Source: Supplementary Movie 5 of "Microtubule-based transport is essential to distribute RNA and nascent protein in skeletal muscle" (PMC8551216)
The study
The authors examine where RNAs lie in skeletal muscle cells and how they move. For live imaging they use the MS2 system in myotubes differentiated from mouse C2C12 myoblasts: a reporter RNA carrying MS2 hairpins is bound by MCP-Halo, a coat protein-HaloTag fusion stained with the far-red JF646 ligand.

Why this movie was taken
It accompanies the live RNA tracking as the condition without the reporter. The myotubes express MCP-Halo but no MS2 reporter RNA; no drug treatment is mentioned. One grey-scale widefield channel (100x objective) is shown, apparently with inverted contrast, so stronger signal looks darker. Large dark ovals are not labelled. The first and last frames show different fields, so the file probably joins several clips, with the clock (probably min:s) likely restarting: 00:00 in the first frame, 00:26 in the last. The frame interval of this movie is not stated. Scale bar 2 µm; black bands are padding.

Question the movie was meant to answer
What does the MCP-Halo signal look like in myotubes without MS2 RNA, and are any discrete or moving spots visible?

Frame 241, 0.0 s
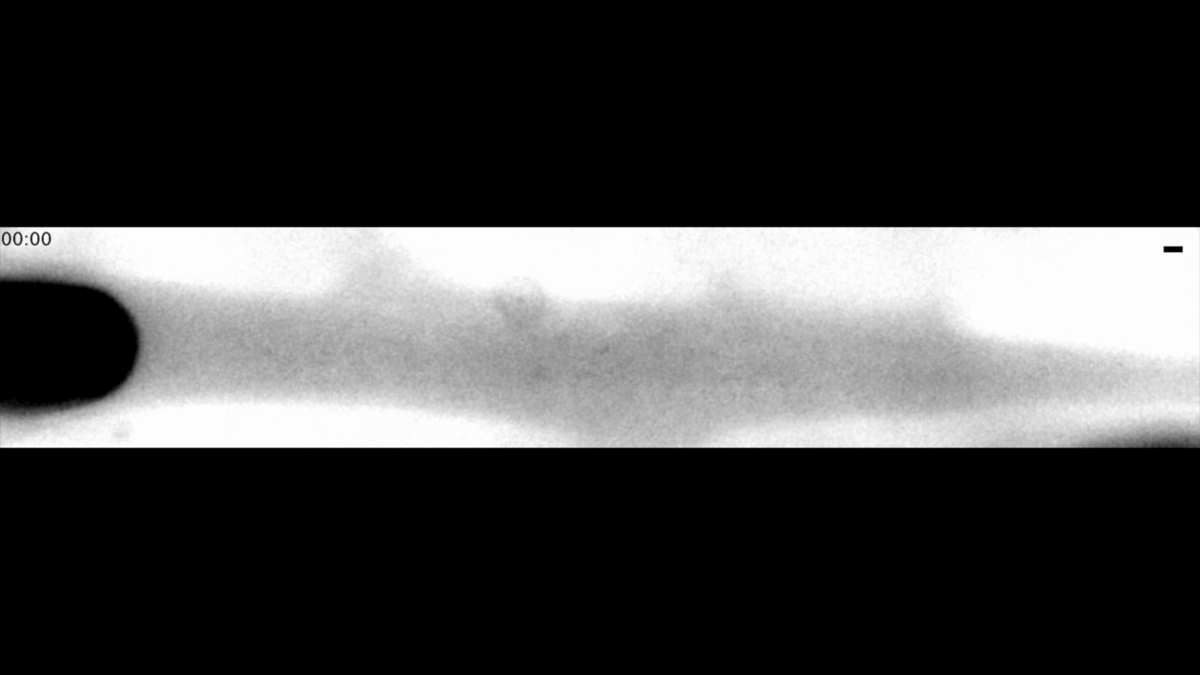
This is a stretch of a C2C12 myotube, a long syncytium formed by fusion of myoblasts, in which many nuclei feed RNA into one shared cytoplasm. An RNA made at one nucleus must diffuse or be carried by motors along microtubules to serve distant parts of the cell. In the MS2 system, many MCP-Halo proteins gather on one hairpin-bearing RNA, so the RNA stands out as a spot above the unbound pool. Here the hairpins are absent, so the movie tests whether MCP-Halo alone forms spots, or is carried along, in a way that could pass for RNA transport.

At the start, free MCP-Halo fills the cytoplasm as a haze that follows the myotube's shape, stronger where the cell is probably thicker, since widefield sums signal through depth. The intensely labelled oval at one end is probably a nucleus that concentrates MCP-Halo. Coat proteins are often given a nuclear localization signal to draw the unbound pool out of the cytoplasm (PMC6913125), though this tag's design is not given. Most of the cytoplasm's fine grain looks like camera noise, but one faint speck in mid-cytoplasm stands slightly above it. A faint rounded body several micrometres wide at the cell margin is far too large for a single RNA particle and may be a bleb or vesicle. Neither persistence nor motion can be judged from one frame.

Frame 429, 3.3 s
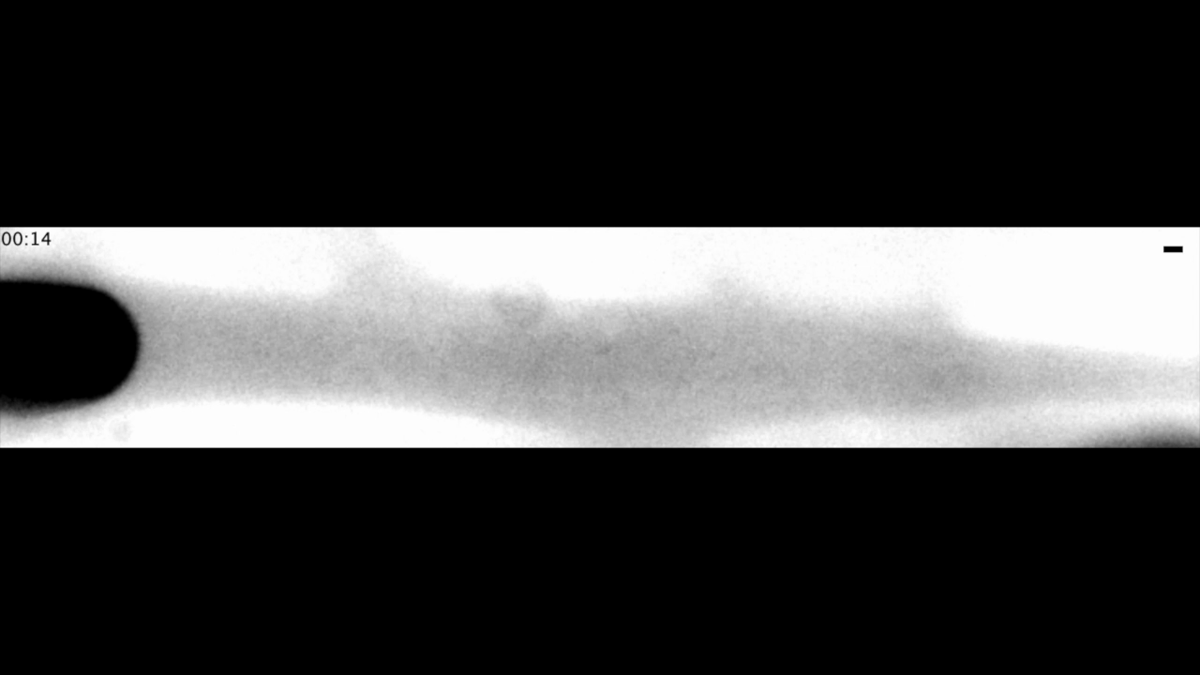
Over about 14 s on the movie's clock, most MCP-Halo stays dispersed through the myotube cytoplasm, but about 18 faint concentrations also hold their places within it. They become apparent only when the grain is averaged over time: each is roughly 0.6 to 2 µm wide and only about 11 to 22% stronger than the haze around it. Random noise would not return to the same places, so these are real structures, though not necessarily inside the cell. They could be coat protein in vesicles or lysosomes, small aggregates, or dye stuck to the glass beneath.

No spot is seen to travel. Cargo moved by motors at the roughly 1 µm/s known from other cells would cover more than 10 µm in this time, but a particle less than about a tenth above the haze could be missed.

The presumed nucleus keeps its intense label and sharp edge, so the contrast between nucleus and cytoplasm is maintained; saturation would hide changes inside it. The cytoplasmic haze fades by roughly a tenth, more likely from bleaching than protein loss. The rounded body at the margin stays in place, which argues against transported cargo.

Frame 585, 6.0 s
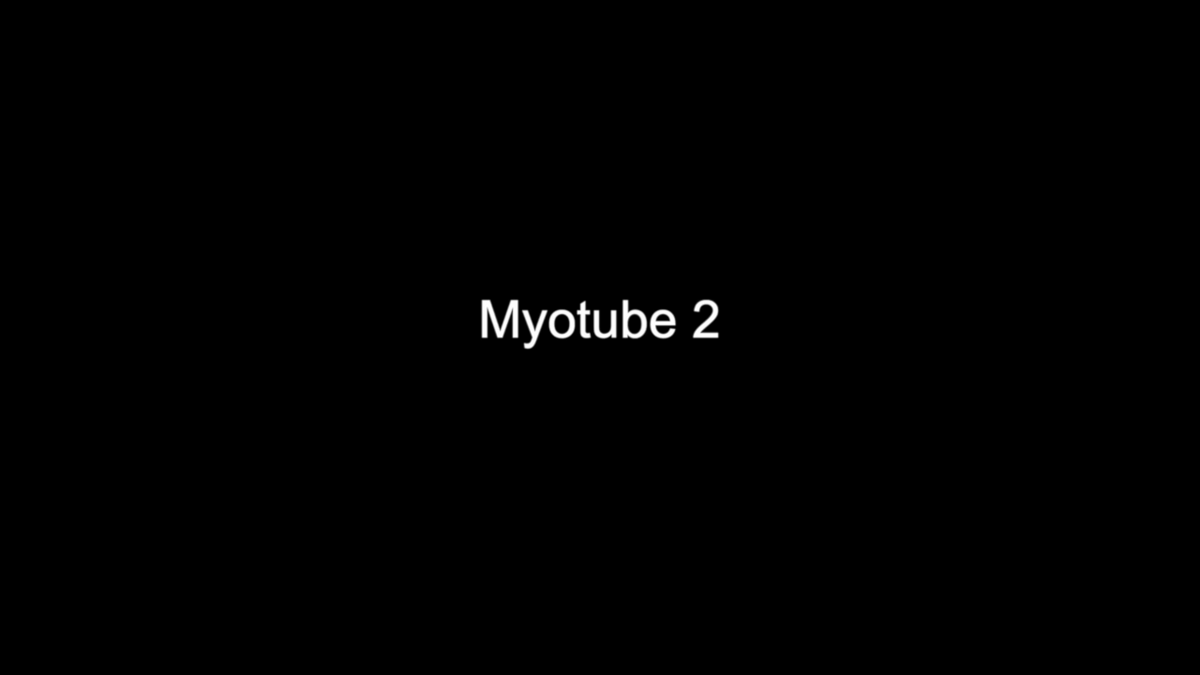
The first myotube holds a steady state to the end of its clip. From 00:14 to 00:26 on the movie's clock, most MCP-Halo remains dispersed, and the faint concentrations seen earlier stay within about 0.15 µm of their places. Objects that still over tens of seconds are not being carried and are not diffusing freely; they are probably tethered or caged, or lie on the glass. Because this cell has no hairpin RNA, faint stationary spots alone cannot be read as RNA. No spot traces a path, though a dim particle could hide in the grain.

The presumed nucleus keeps its steep boundary with the cytoplasm. Free protein could probably spread 10 µm or more in this time, so something must maintain the difference: most likely nuclear import or retention, with the nuclear envelope slowing escape. The nucleus is saturated on this display, so changes inside it would be hidden.

The title card now introduces a second myotube, a test of whether this absence of transport-like spots holds in another cell.

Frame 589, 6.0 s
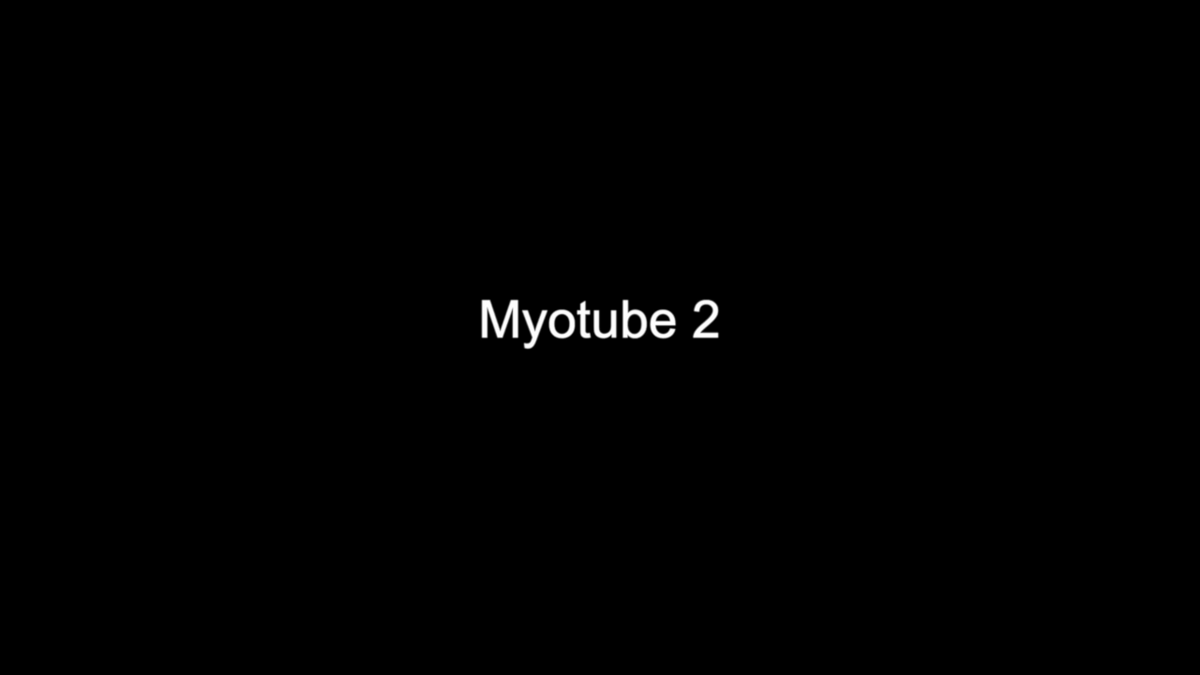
No myotube is in view, only the title card for the second cell, so this interval neither supports nor weakens the reading of a mostly dispersed MCP-Halo pool with faint, stationary concentrations in the first. The second cell matters because myotubes probably differ in how much MCP-Halo they express. A lower free pool would give a dimmer haze, against which any small clusters or particles should stand out better, whereas a high pool could hide them. If that cell also shows a cytoplasmic haze, a strongly labelled nucleus and no more than faint, static spots, these features are less likely to be peculiar to one cell.

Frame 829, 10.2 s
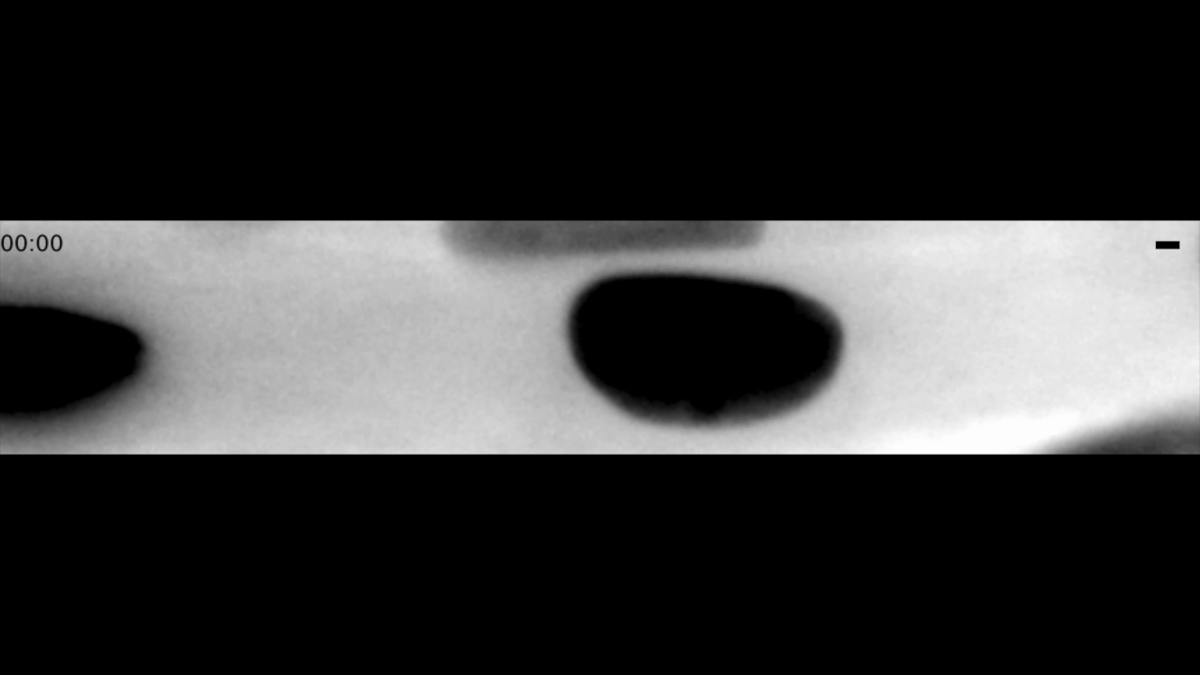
The second myotube shows the same two-pool arrangement at the start of its clip. Free MCP-Halo forms a smooth cytoplasmic haze with no convincing compact spots, and it is far more concentrated in two large ovals. The complete oval, roughly 23 by 13 µm, fits a myonucleus, and two such bodies along one continuous haze fit a syncytium. This supports nuclear accumulation of the coat protein as a general feature rather than a quirk of the first cell.

The nucleus's lower rim is weaker and uneven, so the label there is not saturated. The nucleus probably thins toward that edge, and uneven nucleoplasm may add to the irregular outline. The haze is stronger between the nuclei and weakens beyond the complete one, most likely because the cell is thinner there. The paler, blurred bodies at the field's margins may be out-of-focus or less strongly labelled nuclei, possibly of neighbouring cells. Whether anything moves must await later frames.

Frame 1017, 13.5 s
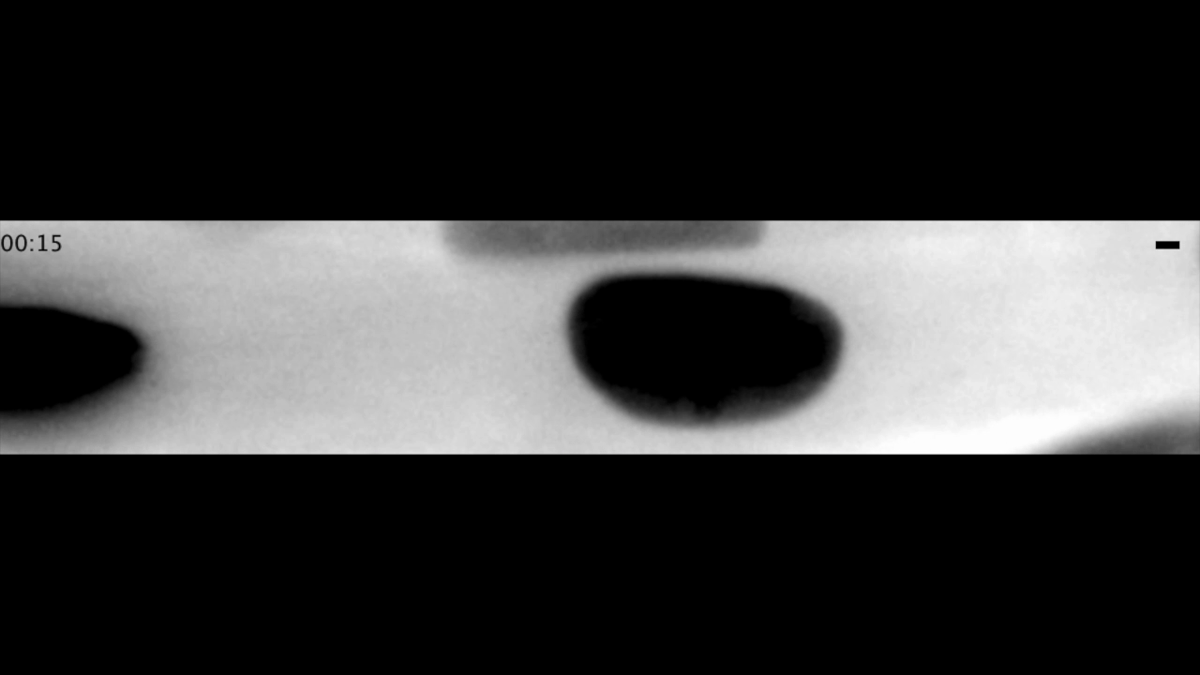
One faint MCP-Halo spot travels in the second myotube, although there is no reporter RNA for it to mark. It starts about 4 µm beyond the complete nucleus and moves away from it, roughly along the cell's long axis, covering about 1.7 µm from 00:00 to 00:15 on the movie's clock. It creeps at less than 0.1 µm/s for 10 s, then speeds up to about 0.2 µm/s. A faint patch about 5 µm away stays put, so neither stage drift nor bulk flow of the cytoplasm explains the motion; slow transport along the cytoskeleton is more likely. The spot is about 0.7 µm wide, only about a tenth above the haze and hard to see in single frames. It could be a vesicle or lysosome holding coat protein or dye, or a clump of MCP-Halo. Otherwise the coat protein stays dispersed, with no other convincing moving spot.

Both nuclei keep their position and outer outline. Their fully saturated cores draw back slightly at the tip of the cut-off nucleus and along the rim of the complete one, exposing unevenness there. The haze fades as well, so gradual JF646 bleaching is the likely cause, though a small nuclear leak, diluted in the large cytoplasm, cannot be excluded. The paler bodies at the margins stay in place.

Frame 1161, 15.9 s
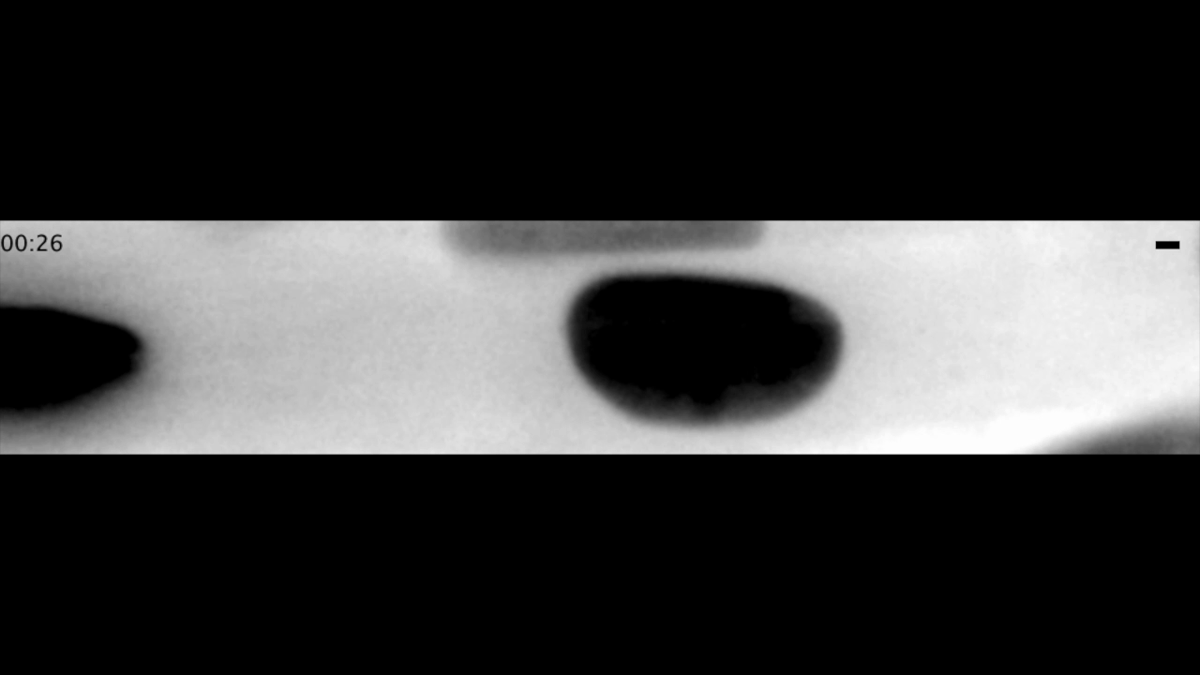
The travelling MCP-Halo spot in the second myotube slows and stalls. After 00:15 it moves a further 0.9 µm away from the complete nucleus, slowing from about 0.2 µm/s, and from about 00:21 it stays almost still. Its total run is about 2.6 µm. A start, a faster stretch and a stop in one direction look more like cargo engaging and leaving a cytoskeletal track than free diffusion, though no motor or track is labelled. Most of the coat protein stays dispersed, as before. A slow, directed run can therefore occur without hairpin RNA, so directed movement by itself does not identify a reporter RNA.

Both nuclei hold their outline and position. In the complete nucleus, the saturated core recedes slightly further along the lower rim, and faint mottling just emerges within it by the end, most likely through continued JF646 bleaching. The steep nuclear boundary still points to import or retention.

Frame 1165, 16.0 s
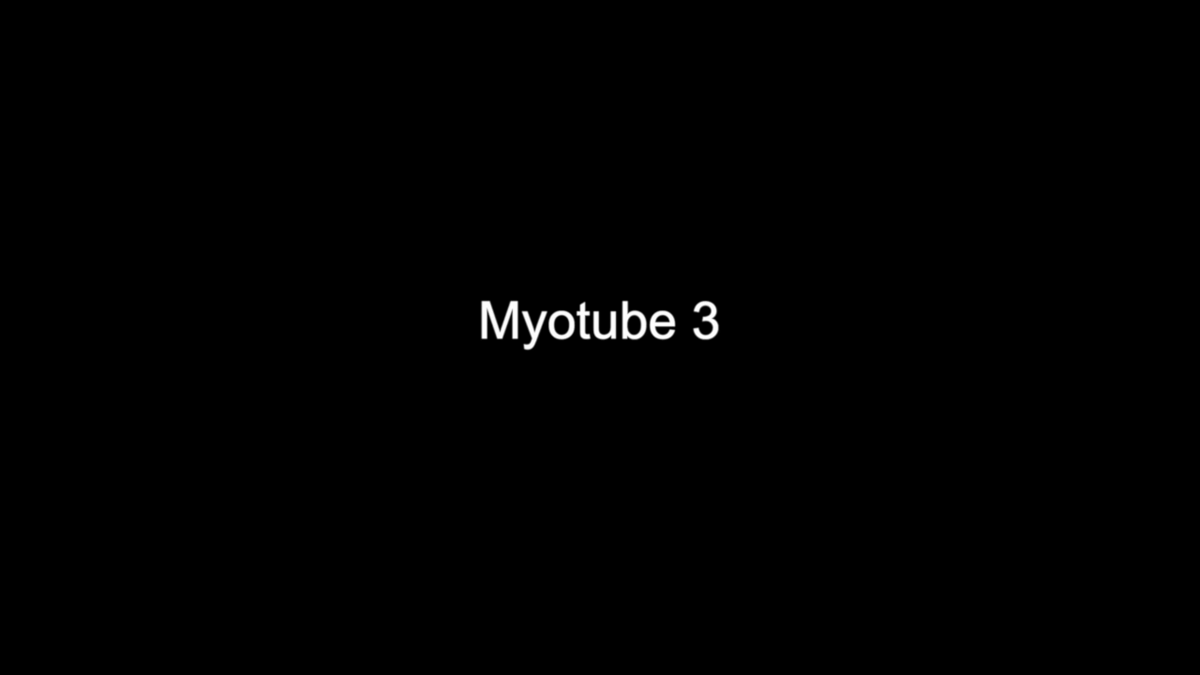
No myotube is in view, only the title card for a third cell, so this interval adds no evidence about how MCP-Halo behaves. The third myotube matters because the first two cells have already shown faint spots without hairpin RNA, stationary in one and slowly travelling in the other. Unbound coat protein might aggregate where expression is high, or collect in lysosomes as it is degraded. Lysosomes can be carried by motors along microtubules, so label inside them could pass for travelling RNA.

The question is now how often such spots arise, and how they compare in brightness with spots in reporter-expressing myotubes, which also depends on MCP-Halo levels and imaging settings that this movie does not show. A third cell with a cytoplasmic haze, strongly labelled nuclei and few faint spots would make this mostly dispersed state look more general.

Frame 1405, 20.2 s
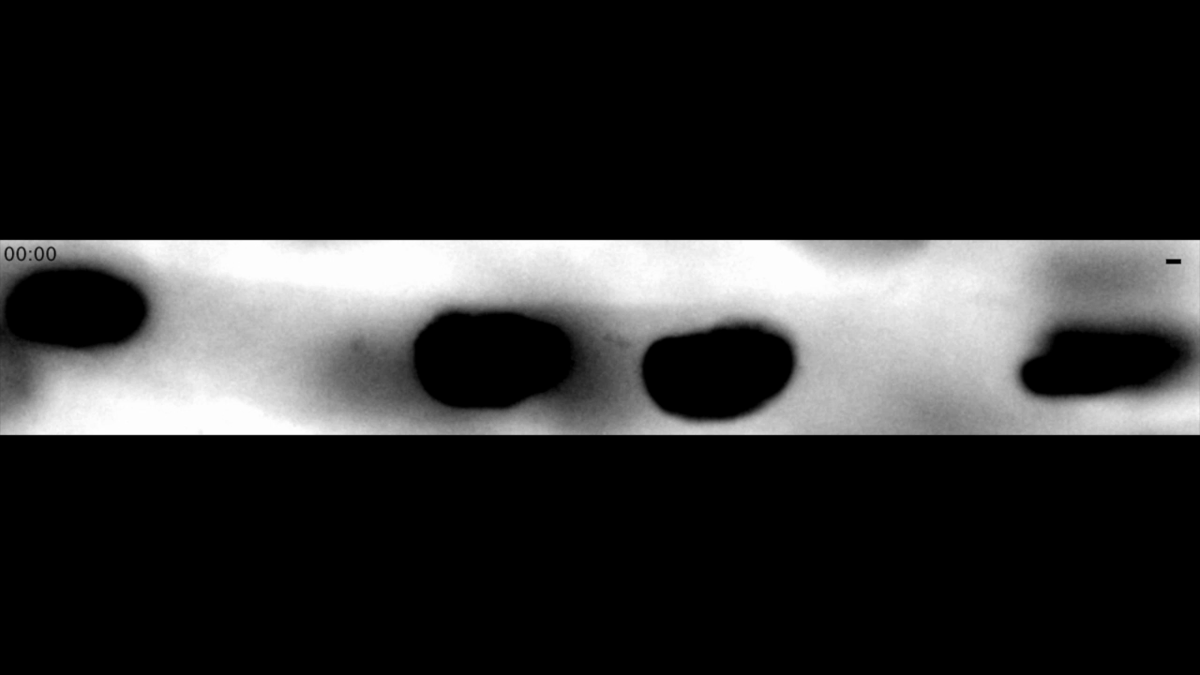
The third myotube opens with the same two pools: dispersed MCP-Halo in the cytoplasm, and far more in four large bodies strung along it. At roughly 20 by 13 µm, the two complete central ones fit myonuclei, and their spacing of about 30 to 60 µm along a continuous haze fits a syncytium. Nuclear accumulation in a third cell, and in every presumed in-focus nucleus here, suggests that all of them import or retain the coat protein. The narrower, lobed body at one end may be a tilted or deformed nucleus, or two overlapping ones.

The haze deepens on both sides of one central nucleus, probably from thick perinuclear cytoplasm or out-of-focus nuclei at another depth. Within those zones lie a few faint, ill-defined darker patches. They could be small MCP-Halo accumulations, for instance in lysosomes, or merely uneven haze, so they are the places to watch for persistence or movement. Elsewhere I see no convincing compact spots.

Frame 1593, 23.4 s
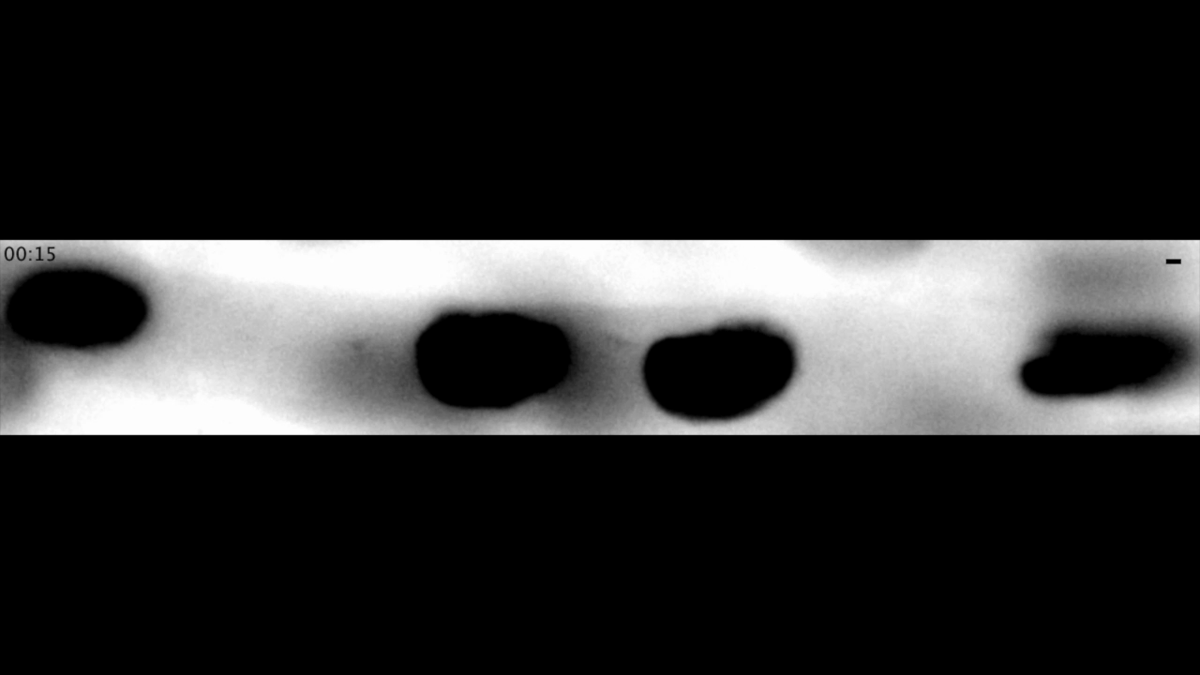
The third myotube holds small, lasting concentrations of MCP-Halo, and one much fainter spot that moves. Of the patches flagged at the start of the clip, the one in the deep haze beside the central nucleus stays within about 0.1 µm from 00:00 to 00:15 on the movie's clock. At about 1.5 µm wide and diffuse, it is too broad for an in-focus single RNA particle; it could be coat protein in a lysosome, a small aggregate or an out-of-focus structure. The fainter patches on the nucleus's other side also stay put.

The moving spot lies about 9 µm from that patch, farther out from the nucleus, and creeps about 1.4 µm toward it, at roughly 0.1 µm/s. The fixed patches rule out drift of the field. Only about 6% above the haze, it is barely separable from the grain in single frames. Slow transport of a vesicle or aggregate would explain it, so neither a faint spot nor slow movement need mean hairpin RNA here. Genuine RNA can also be stationary, so reporter spots need judging by brightness, size and number as well.

The nuclei keep their positions, while their saturated edges and the nearby haze weaken slightly, consistent with JF646 bleaching.

